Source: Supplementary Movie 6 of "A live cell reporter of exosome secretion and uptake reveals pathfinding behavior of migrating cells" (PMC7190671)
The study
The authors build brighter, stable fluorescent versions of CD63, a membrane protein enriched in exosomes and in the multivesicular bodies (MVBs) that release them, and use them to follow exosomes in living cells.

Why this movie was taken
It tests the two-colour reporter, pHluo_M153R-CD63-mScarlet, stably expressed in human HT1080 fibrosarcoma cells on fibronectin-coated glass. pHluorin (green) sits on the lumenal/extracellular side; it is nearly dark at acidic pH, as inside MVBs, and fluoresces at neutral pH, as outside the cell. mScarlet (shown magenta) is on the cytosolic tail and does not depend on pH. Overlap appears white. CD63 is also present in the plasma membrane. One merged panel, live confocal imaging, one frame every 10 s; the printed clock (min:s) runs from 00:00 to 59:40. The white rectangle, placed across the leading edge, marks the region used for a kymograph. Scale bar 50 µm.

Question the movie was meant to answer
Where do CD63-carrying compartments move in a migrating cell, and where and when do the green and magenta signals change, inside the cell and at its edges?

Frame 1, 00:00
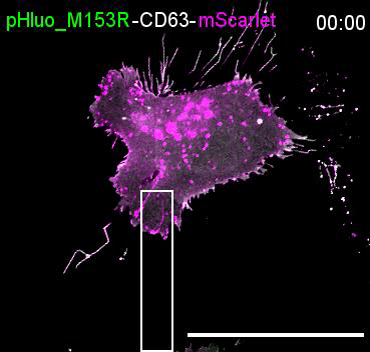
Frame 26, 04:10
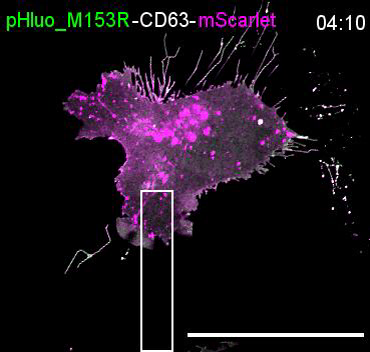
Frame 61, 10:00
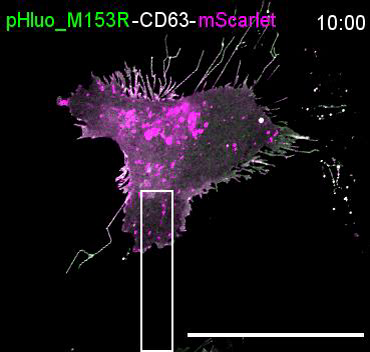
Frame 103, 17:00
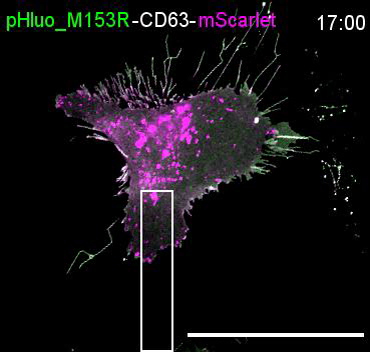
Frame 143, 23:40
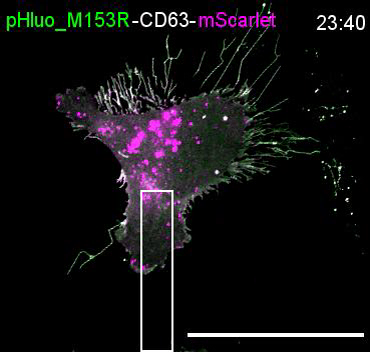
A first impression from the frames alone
The retreating tail seems to sweep up a dual-signal spot that had stayed fixed to the glass. Seen: the spot keeps nearly the same position relative to the glass from 00:00 to about 15:20, while neighbouring mScarlet-only vesicles move and the tail reshapes. It starts to move only when the retreating margin reaches it (17:00-18:40), and a similar spot then lies well inside the cell by 22:00. Inference: it may have been exosome or membrane material trapped between cell and fibronectin, exposed to neutral medium, then detached and internalised by the passing rear margin. That would make the tail a site of re-uptake of the cell's own material as well as of deposition. Continuity is uncertain because the spot disappears around 20:00 and similar spots reappear at 20:50-21:00.

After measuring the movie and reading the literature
A neutral spot near the tail later acidifies
In one crawling cancer cell, a bright spot near the rear that looked glued to the glass was wobbling all along; it later moved inwards and lost much of its green signal as if acidified, so it was probably inside the cell by then, but this movie cannot show whether the tail swallowed it.

What cannot be settled comes first: one cell, one focal plane and one spot, with no acid wash, z-stack or inhibitor. Whether the tail internalised anything is untested.

The first reader saw a white (green plus magenta) spot inside the tail of a migrating HT1080 cell, judged it fixed to the glass until the rear edge arrived, and suggested that the tail swept it up.

The spot is real and stays in a small area for 16 min, but is not fixed. With stage drift removed, 8 of 8 glass deposits have SD 0.05-0.15 px, while the spot wanders with SD 1.0-1.2 px and a median 0.56 px per 10 s. This meets the first reader's own refutation criterion. The edge does not visibly run over it: from about 10 min the spot lies some 2.5-3 µm inside the rear, and from 16-17 min it moves inwards as the rear retracts.

The gap near 20 min is probably a focal excursion: a faint green blur remains nearby in frames 122-125 while other structures stay sharp, although red shows no matching peak in frames 122-124.

The first reader missed what follows. The spot travels to the perinuclear cluster, and from 27:00 to 32:00 green/red falls from about 0.9 to 0.42 with red largely kept, while fixed deposits become greener. With the transport, this strongly suggests an acidifying intracellular compartment by then. A second white spot, which comes into view within the cell outline at 20:50, is magenta about 8 min later.

Entry time remains open. The wobble from the first frame fits a neutral compartment already inside, but this needs at least 27 min at neutral pH. Evidence against that reading: mobility about doubles after the tail episode, green/red steps from 0.98 to 0.92, and acidification then starts 7-10 min later, near the paper's 7 min median. These fit uptake during retraction, but also a freed organelle. Wobble does not separate inside from outside: the second spot moves less, and Movie 7's stationary spot also exceeds most deposits. That spot, the only other testable case, was not collected as a rear edge approached.

The source paper reports uptake and acidification at the front (Fig. 7b-d) and uses this movie for secretion at protrusions. Other groups report uptake of tracks or migrasomes left by other cells. What is left is one more vesicle acidifying on its way inwards, with an unusual start near the tail. An acid wash and z-stack before 15:00 would decide.

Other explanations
1. External vesicle or membrane loosely tethered under the cell, internalised during rear retraction at about 16:20-20:30 (about 0.27). For: ratio flat until then; inward motion, higher mobility and a small ratio step follow; acidification starts about 7-10 min later, close to the paper's median of 7. Against: no uptake step resolved; not glass-fixed; 10-40 times the deposits' 10-s MSD; slow inward drift began earlier; 0 of 1 testable other movies repeats it.
2. External particle on the dorsal surface or in a deep membrane pocket, later internalised (about 0.12). For: focal excursion. Against: in the same plane as retraction fibres and deposits for 20 min. Not excluded.
3. Two unrelated spots before and after 20:00-21:00 (about 0.07). For: red gives no matching blur in frames 122-124. Against: green blur at the expected place.
4. Glass-fixed deposit swept up by the tail, as first written (about 0.03). Against: drift-corrected tracking.
5. Bleaching or display as the cause of the colour change (about 0.03). Against: deposits become greener. Clipping limits the exact ratio.

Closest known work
Nearest, opened: PMC7190671 (the source). Same reporter and cells, and the same white-to-magenta change of internalised deposits, at the front. Left as new: one spot near the tail, entry unseen, neutral for at least 27 min if it was inside throughout.
PMC10431708 (opened): cancer cells engulf parts of fibroblast tracks beneath them through clathrin structures; another cell's material, not tail re-uptake.
PMC9270958 (opened): neural crest cells deposit CD63-pHluorin vesicles and take up nearby migrasomes; no self re-uptake at the rear or acidification in the passages read.
PMC8325962, PMC9203271 (abstracts only): macropinosome maturation and shrinkage; a generic basis.
PMC4435734 (abstract only): exosome secretion and directional movement of cancer cells; no tail uptake mentioned.

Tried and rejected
Glass-fixed: rejected against eight deposits. Whole-field focus loss at 20:10-20:30: rejected, other structures stay sharp. Bleaching: rejected, deposits trend the other way. Mobility as proof of being inside: not decisive; spot 2 moves less, and spot 1 itself moves more later. Automatic tracking of spot 2 after frame 150 reaches its search limit and picks up a magenta neighbour, so timing is by eye. The Movie 7 scale bar was not detected, so only ratios within that movie are used. Off-cell point (301,137) in a check was a drifting tracker, excluded.

